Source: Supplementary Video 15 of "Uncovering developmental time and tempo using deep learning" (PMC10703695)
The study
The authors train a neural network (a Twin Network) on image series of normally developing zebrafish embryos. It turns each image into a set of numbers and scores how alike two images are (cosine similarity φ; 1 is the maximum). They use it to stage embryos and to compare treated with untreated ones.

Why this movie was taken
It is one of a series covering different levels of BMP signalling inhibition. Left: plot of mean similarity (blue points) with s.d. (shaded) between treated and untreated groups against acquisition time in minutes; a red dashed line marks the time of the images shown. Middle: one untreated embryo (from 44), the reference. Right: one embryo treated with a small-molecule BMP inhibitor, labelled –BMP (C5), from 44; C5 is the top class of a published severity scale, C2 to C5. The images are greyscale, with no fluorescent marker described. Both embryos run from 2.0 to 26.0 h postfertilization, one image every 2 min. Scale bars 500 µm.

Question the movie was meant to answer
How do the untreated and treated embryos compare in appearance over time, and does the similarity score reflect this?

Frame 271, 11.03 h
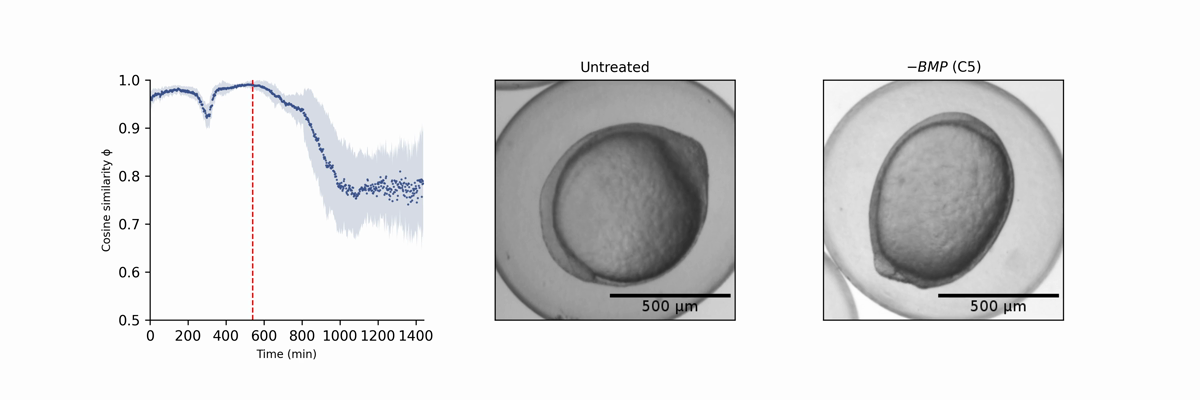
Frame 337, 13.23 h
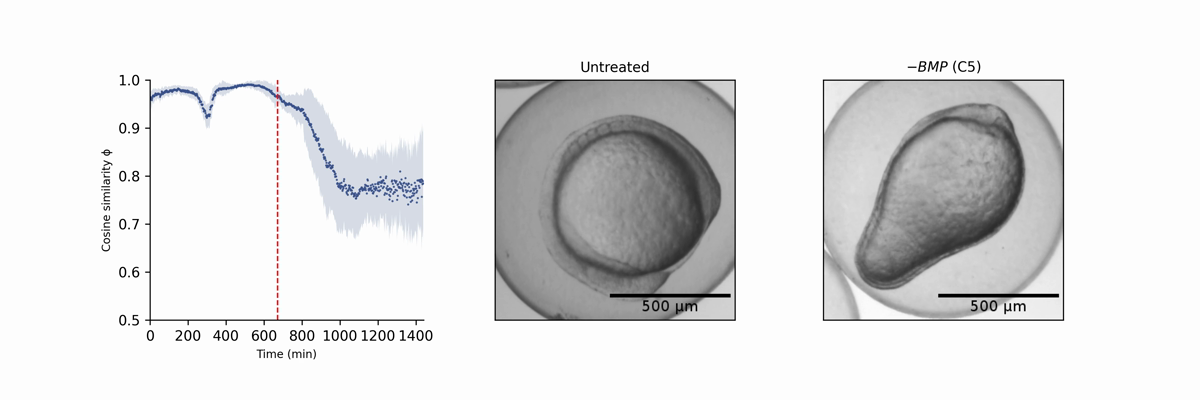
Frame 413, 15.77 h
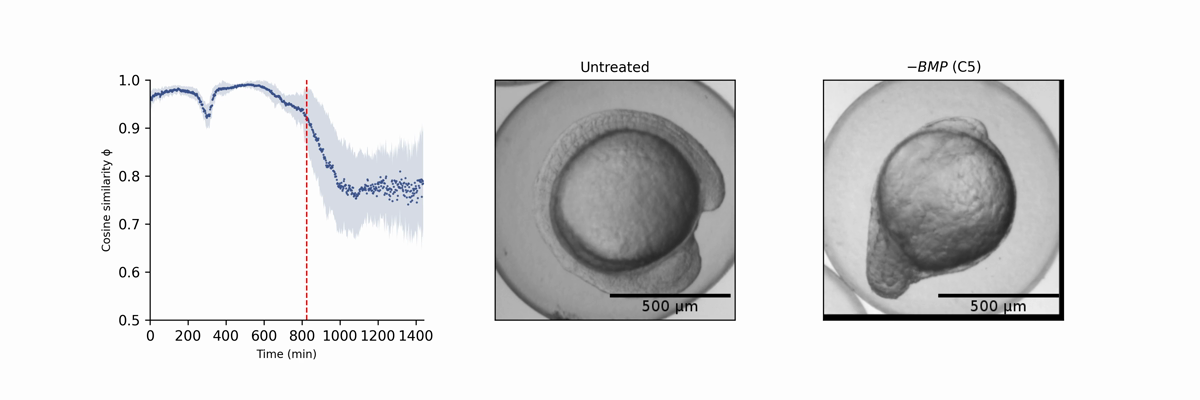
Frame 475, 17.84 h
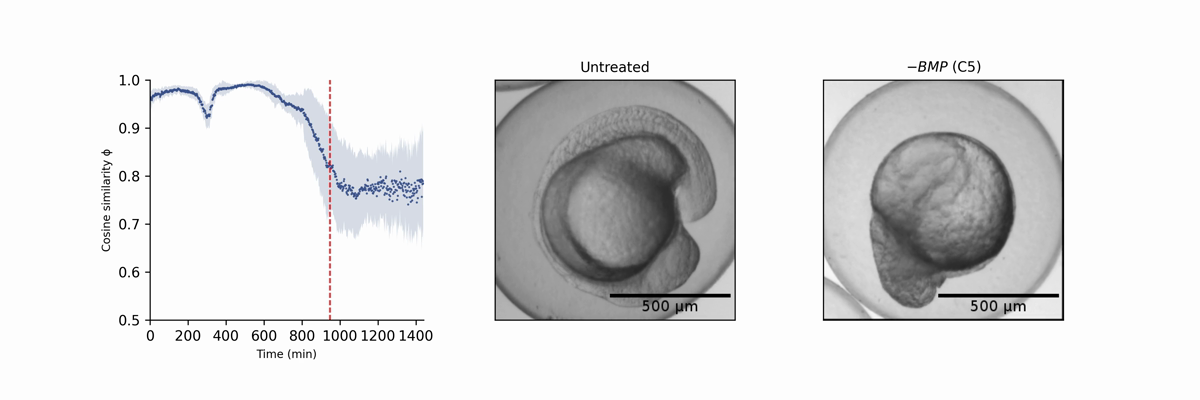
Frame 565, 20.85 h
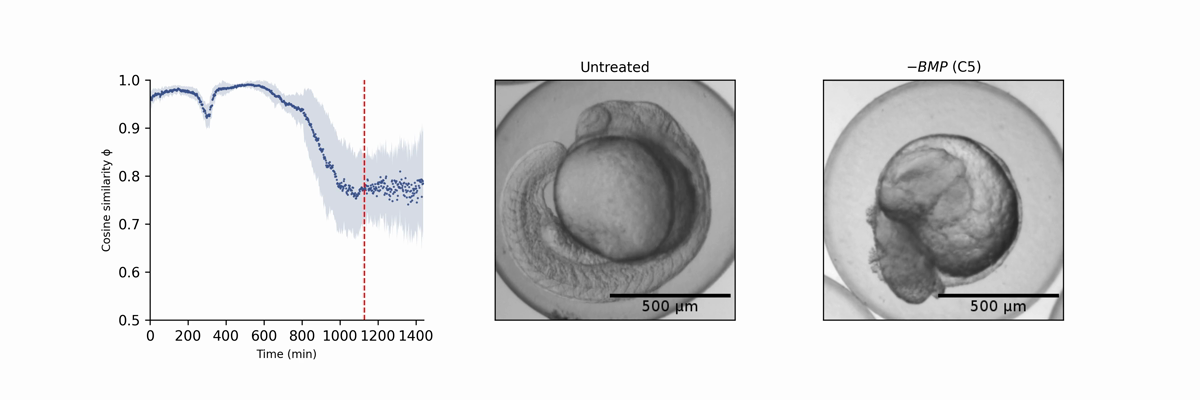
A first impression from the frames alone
The treated yolk is drawn into an early narrow extension and then fully recoils. The treated yolk narrows toward the posterior between 12.26 and 13.63 h, hours before the untreated embryo draws out its yolk extension (about 17 to 18.45 h). It then withdraws and is nearly spherical by 15.70 h, leaving a yolk-poor stump. Circumferential squeezing by dorsalized trunk tissue explains the narrowing, but the reversal needs something more: posterior tissue filling the neck, failure of the constricting ring, or yolk cortical tension overcoming it. The sequence suggests that making a yolk extension and holding it are separable, and that holding it may need tissue missing after BMP loss. This is an inference from shape alone.

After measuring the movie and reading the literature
BMP-inhibited tails empty themselves of yolk
In five of five zebrafish embryos with reduced BMP signalling the yolk is first stretched into a pear shape and then leaves the tail end and rounds up; in the one embryo measured this takes about two to three hours and looks more like the tail closing on the yolk from behind than like a grip being lost, though the cause was not tested.

What cannot be settled comes first: these films show shape only, with no label for tissue or yolk surface, so why the yolk moves is untested.

What is seen is clear. A zebrafish embryo without BMP signalling makes back-type tissue all the way round its body (established knowledge). Here its yolk is drawn into a pear by 12-13 h, then leaves the tail lobe and is nearly round by 15.2 h, leaving a stump of tissue. The traced yolk's aspect ratio rises from 1.38 to 1.65 and falls to 1.05; its length drops from 818 to 574 um; a crude volume estimate goes from 100 nl to a steady 90-95 nl. The untreated yolk is round throughout these hours and draws out later.

It is not a quirk of one fish. All five BMP-loss embryos shown, one each for C5, C4, C3, -BMP and swirl, stretch and then empty, though four were judged by eye and three have the tail tip partly cropped. The single PCP-inhibited embryo and the single untreated embryo do not.

The interpretation needs narrowing. 'Recoil' suggests a stretched thing let go, but the yolk edge takes roughly three hours. At fixed distances from the outer tail tip, yolk in the last 100 um only narrows after 12.9 h until none is left, and the 100, 150 and 200 um levels empty in that order. A failing ring would open the neck there; it does not. One measurement goes the other way: at 200 um the yolk widens by about 40 um at 14.4 h before closing, as expected if surface tension were rounding it. I favour the tissue that made the pear going on closing from behind (0.6), with tension as a serious rival or partner (0.3). Nor is the pear shown to be a yolk extension: it is early, broad and involves the whole yolk.

Rotation is unlikely: the embryo rolls, but after the yolk has rounded. Leakage is unlikely given the volume estimate, which assumes a round cross-section.

The source paper films this but uses the classes only to test detection; Fig. 4, Extended Data Fig. 6, the supplement and the review file do not describe it. The nearest paper opened is betty boop, where a ring closing on the yolk bursts it or pinches it off, earlier and without BMP loss; dorsalized embryos that lyse are also known. What is left is a timed description in one embryo, repeated by eye in four. That holding yolk in the tail needs BMP-dependent tissue remains possible and untested. Modest interest: reproducible, and largely expected from dorsalization.

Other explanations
1. Yolk cortical tension pulls the yolk round and tail tissue fills the space passively: fits near-sphere, steady volume and the 40 um re-widening at 200 um; slow speed argues against a sudden elastic release, not against slow viscous relaxation. 0.3 as main cause. 2. Failure of the constricting ring: predicts the neck opening; the last 100 um only narrows; the 200 um re-widening is partial evidence for it but lies at the shoulder of the rounding yolk. 0.04. 3. Rotation: the embryo rolls, the head sliding into view after about 15.6 h, but yolk aspect ratio is already 1.05 at 15.2 h with the stump in profile, and 4 of 4 other embryos do the same. 0.03. 4. Leakage: estimated volume 90-95 nl before and after withdrawal, no debris then; the estimate assumes rotational symmetry. 0.02. 5. Cropping, jitter or splicing: a few pixels against 240 um of shortening. 0.01. Naming: the pear tip is over 150 um wide, hours early and part of a whole-yolk deformation, so calling it a yolk extension is not supported.

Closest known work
Nearest opened: PMC2652113 (betty boop/MAPKAPK2): the blastoderm margin constricts the yolk until it bursts, and in hypertonic medium pinches off from the vegetal yolk and heals. Same: a closing ring moves or expels yolk. Differs: at 50% epiboly, not after BMP loss, not in the tail. PMC3814294 (opened; ints6 maternal mutant): severe dorsalization including C5, lysis before 24 hpf, time-lapse during epiboly; no pear-then-emptied yolk in passages read. PMC5773182 (opened; yap1;wwtr1): posterior extension fails from the 15-16 somite stage; no yolk withdrawal in passages read. PMC10250202 (opened; EmbryoNet): same lab, -BMP movies, no description in passages read. PMC3907431 (killifish): abstract only. Recalled, not opened, so only leads: Mullins 1996 and Kishimoto 1997 (dorsalized mutants, elongated embryo, lysis), Virta and Cooper (yolk extension). Left as new: the timed, measured order of emptying in one C5 embryo and its recurrence by eye in four more.

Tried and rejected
Automatic whole-embryo outlines: good for C5 and PCP, but locked on the yolk or lost the tail in several frames of untreated, C3, C4, swirl and -BMP, so cross-movie comparison is by eye and the order of emptying is not measured outside this embryo. Maximum yolk width is noisy (SD up to 75 um), not used. Widths from the yolk tip fall and then rise because the tip itself moves into the wide body; replaced by widths from the outer tail tip. Ten literature searches (titles and abstracts only) found no open paper measuring this; classic papers are outside them.

